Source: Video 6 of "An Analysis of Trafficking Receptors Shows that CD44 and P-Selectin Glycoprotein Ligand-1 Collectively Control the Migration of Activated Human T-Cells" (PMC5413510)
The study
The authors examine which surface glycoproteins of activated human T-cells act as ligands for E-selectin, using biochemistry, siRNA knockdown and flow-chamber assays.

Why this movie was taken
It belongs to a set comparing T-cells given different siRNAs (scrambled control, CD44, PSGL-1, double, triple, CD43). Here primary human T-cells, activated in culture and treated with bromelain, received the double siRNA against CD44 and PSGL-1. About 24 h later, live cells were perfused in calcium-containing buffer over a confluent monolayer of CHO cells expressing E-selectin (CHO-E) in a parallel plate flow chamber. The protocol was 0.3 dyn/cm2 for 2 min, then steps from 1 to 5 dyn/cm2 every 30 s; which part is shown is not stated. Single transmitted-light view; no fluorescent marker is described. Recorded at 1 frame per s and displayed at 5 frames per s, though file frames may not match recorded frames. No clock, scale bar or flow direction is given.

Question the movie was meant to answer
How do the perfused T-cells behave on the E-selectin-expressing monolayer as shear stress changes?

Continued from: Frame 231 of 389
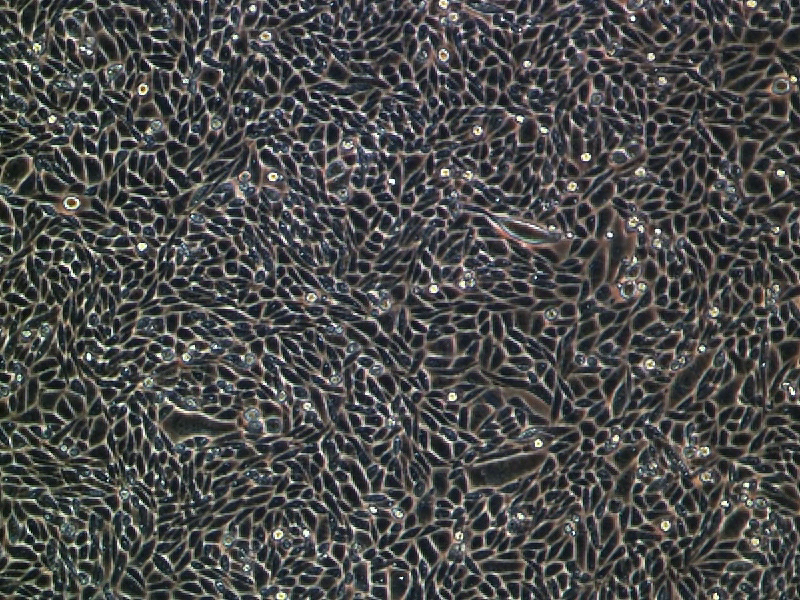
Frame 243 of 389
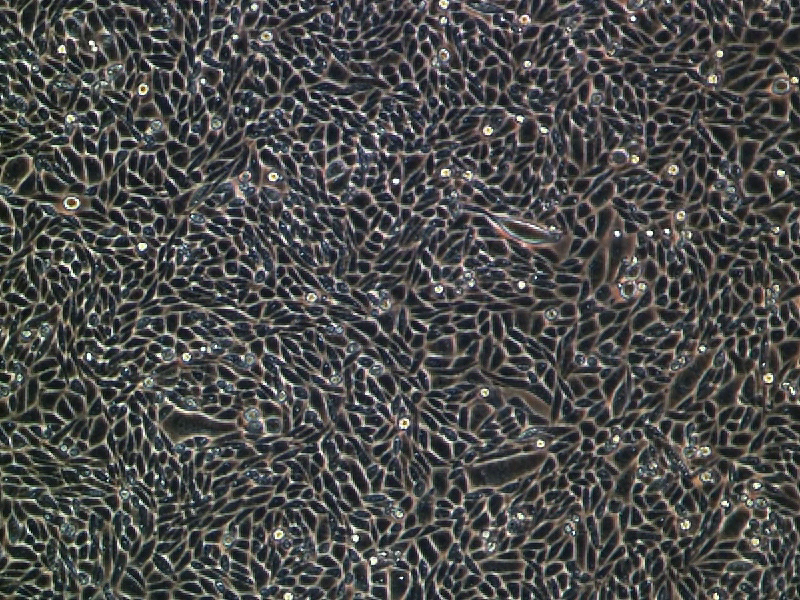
The T-cells' remaining E-selectin ligands come under rising strain, and at the very end of this interval many bonds fail almost together. At about frame 243 one in three tracked T-cells jumps nearly half a diameter or more in a single frame, against about one in ten just before. A T-cell that had been nearly fixed above the elongated CHO cell jumps about four diameters to a rounded cell body, then creeps past it. Two farther downstream in the upper field also lurch ahead, and one in the downstream mid-field that had been slowly gaining speed slides about six diameters, covering roughly a dozen overall.

Such a shared surge, one planned step interval after the last, marks another rise in shear. Yet some cells restart before it, others only creep, and a pair upstream of the elongated CHO cell holds still, so bond number still probably decides which cells yield. A T-cell leaving the elongated cell's tip catches a slow neighbour, after which only one remains beside that site, so the other released or slipped on.

Braking still follows many slips and a few new T-cells appear upstream, but departures now outnumber arrivals, so the bound population is shrinking gradually.

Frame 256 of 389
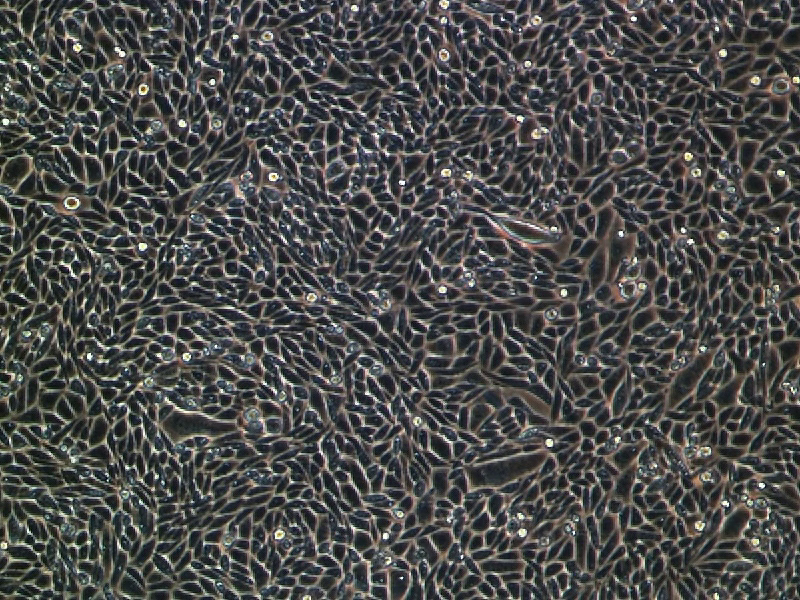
The T-cells' remaining E-selectin ligands regain their hold after the shear step, so adhesion is strained but not failing. For the first five frames or so the attached cells keep surging, and three upper-field T-cells lurch forward within the same moments, by about one to three diameters. Their shared speed then falls by more than a third and all three slow to a creep; one brakes where it meets a stationary neighbour and slowly works past it.

The flow itself does not relax: loosely anchored round bodies stay leaning downstream and streaks of unbound cells remain long and faint. The braking therefore belongs to the T-cells, probably as new bonds form under the higher load and a larger bonded contact shares it.

Other cells yield on their own schedule. The T-cell that had pushed past a rounded body creeps, slips about four diameters, then almost stops near another T-cell. Below the elongated CHO cell, one slips repeatedly, while a mid-field neighbour creeps and then vanishes, probably released.

Two T-cells just upstream of the elongated CHO cell still hold, consistent with firm arrest or dense bonding. A newcomer upstream attaches and creeps about two diameters, so capture continues at a reduced rate.

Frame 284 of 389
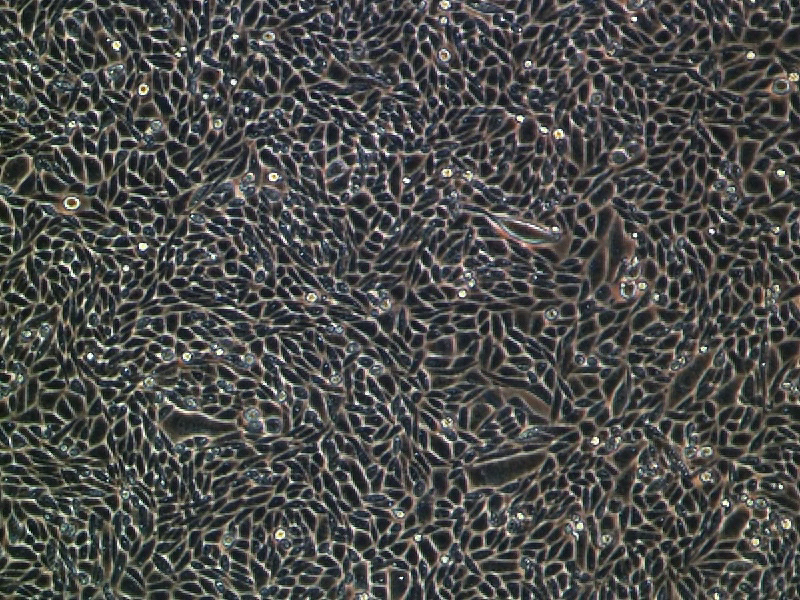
The T-cells' remaining E-selectin ligands now support more continuous rolling under raised shear, with fewer long stalls, while the bound population thins. A T-cell leaving the tip of the large spread CHO cell advances about four diameters without a long stop, and another in the lower field rolls some six diameters to a group of rounded bodies, as expected when new bonds replace failing ones steadily. An upper-field T-cell likewise creeps past a stationary neighbour.

Not all bonding is balanced. Below the elongated CHO cell, one T-cell slides rapidly to a rounded cluster, then slows and works past its lower edge, about ten diameters in all. Two mid-field T-cells that barely move at first speed up later, probably as fewer bonds carry the load.

The pair upstream of the elongated CHO cell still holds. A small shared quickening near frame 272 is timed like the next planned step, but it is weak here and could pass for scatter. Losses run at about twice the rate of arrivals, and few streaks of unbound cells can be seen. Both stronger drag and poorer resupply could therefore thin the population.

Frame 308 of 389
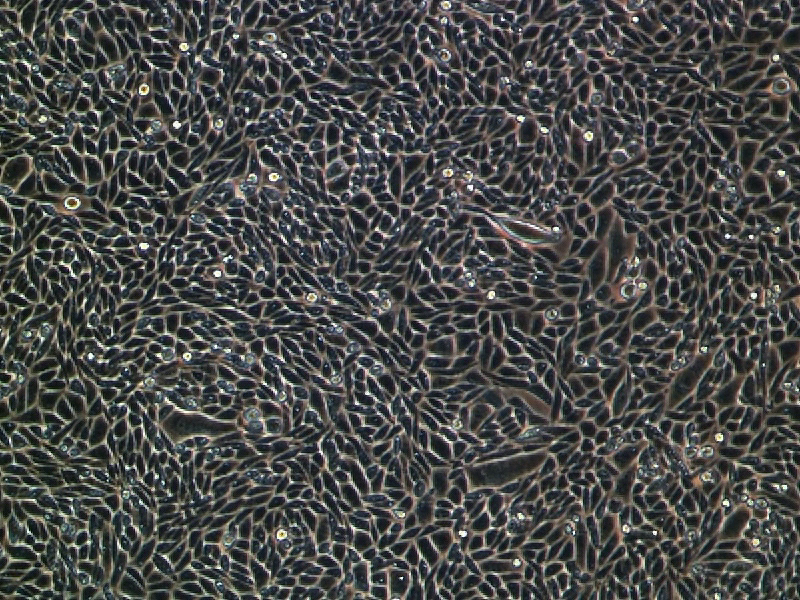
The T-cells' remaining E-selectin ligands still sustain rolling, but more of the moving cells now travel far instead of re-stalling. Below the large elongated CHO cell, one T-cell advances about three diameters in small, similar steps, and an upper-field cell does much the same, fitting bonds replaced about as fast as they break.

Others slip. In the lower field, downstream of the large spread CHO cell, one T-cell works slowly past rounded bodies, surges across open CHO cells and brakes again, some thirteen diameters in all; obstruction may have held it until it cleared them. Another, farther up, speeds up at about the same time. A lower-field cell does the reverse, sliding early and then nearly stopping.

From about frame 299 the attached cells as a group quicken to about a fifth of a diameter per frame, and loosely anchored bodies lean farther at about frame 302, on schedule for another planned rise in shear. The change is smaller than the earlier surges, and the steady rollers barely respond, so those still bound have probably been selected for more or stronger bonds.

The pair upstream of the elongated CHO cell keeps its place, leaning slightly downstream, which fits firm arrest or dense bonding. Detached cells are partly replaced, so numbers change little here.

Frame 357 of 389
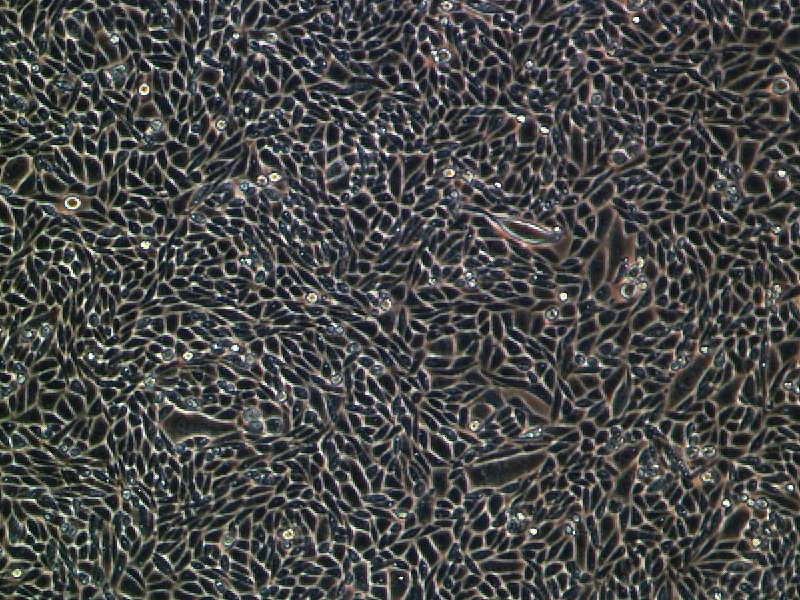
Loss of T-cells continues to outpace capture, although the remaining E-selectin ligands still support rolling. Several bright cells on the downstream side and upper field have left their sites and few replacements appear. One upper-field T-cell advances about nine diameters, then is missing from its path. In the lower downstream field, another speeds up and rolls out of view.

Those that stay bound span the usual range. Below the elongated CHO cell, one T-cell rolls about seven diameters in nearly even steps, indicating that bonds are replaced about as fast as they break. A neighbour above the large spread CHO cell slows over two diameters, and a lower-field cell creeps less than one.

The survivors slow as a group, from about a fifth of a diameter per frame early on to about a twentieth by frames 345 to 357. Yet loosely anchored bodies do not recoil, so there is no sign that the flow has fallen. The simplest reading is selection: fast, weakly bound cells leave and slow, well-bonded cells remain. Bond strengthening under load would add to this.

The pair just upstream of the elongated cell still holds. Arrivals are few and unbound cells have become almost undetectable, so poorer delivery also contributes to the thinning.

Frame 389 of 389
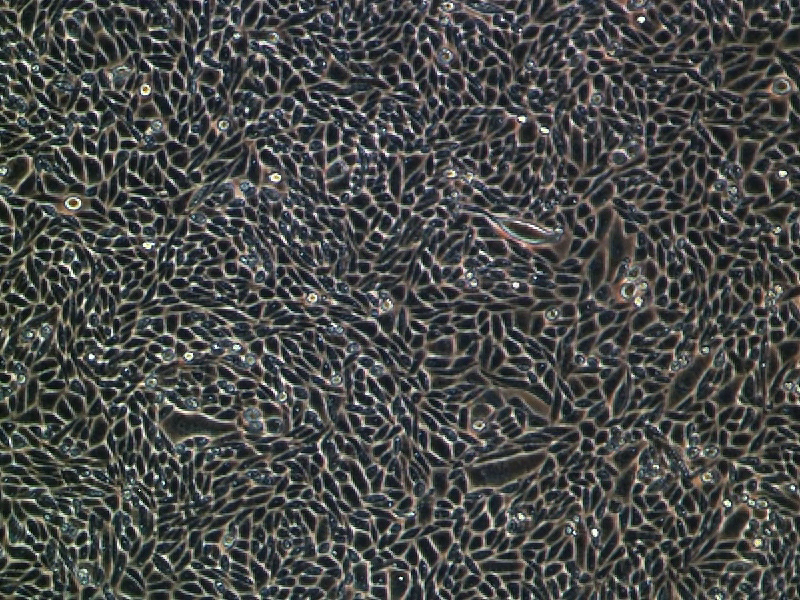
The T-cells' remaining E-selectin ligands still support rolling at the end of the movie, but fewer than half as many cells are left as at the peak, and losses continue. At about frames 361 to 367 the survivors quicken together, the share moving in any frame rising from about 29% to 50%, while loosely anchored bodies lean farther downstream. Shear has probably risen again, and cells that looked settled still slip when drag increases.

Above the large spread CHO cells, one T-cell rolls about eight diameters, fastest early on, and slows as it rounds a rounded cluster. Another, in the lower field, covers about six diameters and nearly stalls after passing a rounded body. Both fit new bonds sharing the load, perhaps helped by contact. Below the elongated CHO cell the reverse happens: a T-cell creeps past round bodies, then slips about four diameters once clear, as expected if they had obstructed it.

Other T-cells leave the cluster's upper edge and sites in the upper and lower upstream field, with only a few possible arrivals. The pair upstream of the elongated cell is still in place, both members dimmer and one nudged less than a diameter downstream.

Depletion of CD44 and PSGL-1 therefore leaves E-selectin adhesion that resists several rises in shear. How much was lost and which ligand remains cannot be judged from this movie alone.

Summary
E-selectin on CHO cells forms brief, calcium-dependent bonds with sialylated, fucosylated sugars on T-cell glycoproteins. A T-cell rolls when new bonds replace failing ones, and slips when too few carry the load. Before frame 62 hardly any T-cells pass, and the few on the surface creep. At frames 62–68 the suspension arrives as streaks of unbound cells, and loosely anchored round bodies recoil upstream, so flow drops as loading begins. Double-knockdown T-cells then accumulate until about frame 160–185, sliding, braking and restarting. From frame 183 the attached cells surge together about every 30 frames, most clearly near 213, 243 and 362, then brake again each time. Bound numbers hold until about 225, then fall to less than half the peak by 389.

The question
Largely answered. T-cells depleted of CD44 and PSGL-1 still tether to and roll on the E-selectin monolayer, and each rise in shear makes them slip without mass release. Loading lasts 120 frames, from 63 to 183, as planned for 2 min at 0.3 dyn/cm2. Surges near 183, 213, 243, 273 and 303 match the 30 s steps, so they probably correspond to 1–5 dyn/cm2; those at 273 and 303 are weak here. Lengthening streaks, round bodies leaning farther downstream, and surges at similar times in three companion movies all point to flow rather than chance bond failure. The surge near 362, and a further lean near 332, fall outside the stated protocol, so their shear is unknown.

Mean speed at the 213 step rises from about 0.09 to 0.2 cell diameters per frame, then relaxes. Loss of weakly bound cells, bond strengthening and dwindling delivery could all shape the later decline.

The scrambled control holds about twice as many T-cells at its peak, but streaks of unbound cells cover about 1.6 times as much of its field, so part of that difference may be delivery. Both movies keep roughly a third of their peak number at the end. Residual ligands could include CD43 or incompletely silenced CD44 and PSGL-1. E-selectin dependence needs calcium chelation or mock-transfected CHO cells.

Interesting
1. T-cells slip at a shear step but brake again while flow stays high (frames 213–222 and 243–256). New bonds under load, or loss of the weakest cells, could explain it. High confidence in the behaviour, low in the mechanism. Follow the same cells through each step and count bonds with tether imaging.

2. A few T-cells hold almost indefinitely. One in the upper upstream field, absent at frame 1, creeps only about two diameters between frames 118 and 389. The pair upstream of the elongated CHO cell also stays, but one member was present at frame 1 and shifts back and forth with flow, so it may be a loosely anchored monolayer cell. Dense selectin bonding or integrins could hold the others. Block each separately.

3. T-cells slow at round bodies and speed up once clear (frames 165, 212, 308, 389). Obstruction, sheltered flow or local E-selectin could act. Moderate confidence. Map E-selectin by immunofluorescence and compare with a smooth E-selectin-coated surface.

4. Neighbouring T-cells in nearly the same flow creep, slip or hold independently, even at a step (frames 178, 212, 243). Uneven knockdown or glycosylation, or chance bond failure, could cause this. High confidence in the variation, low in its source. Track single cells, then stain them for CD44, PSGL-1, CD43 and sialyl Lewis X.

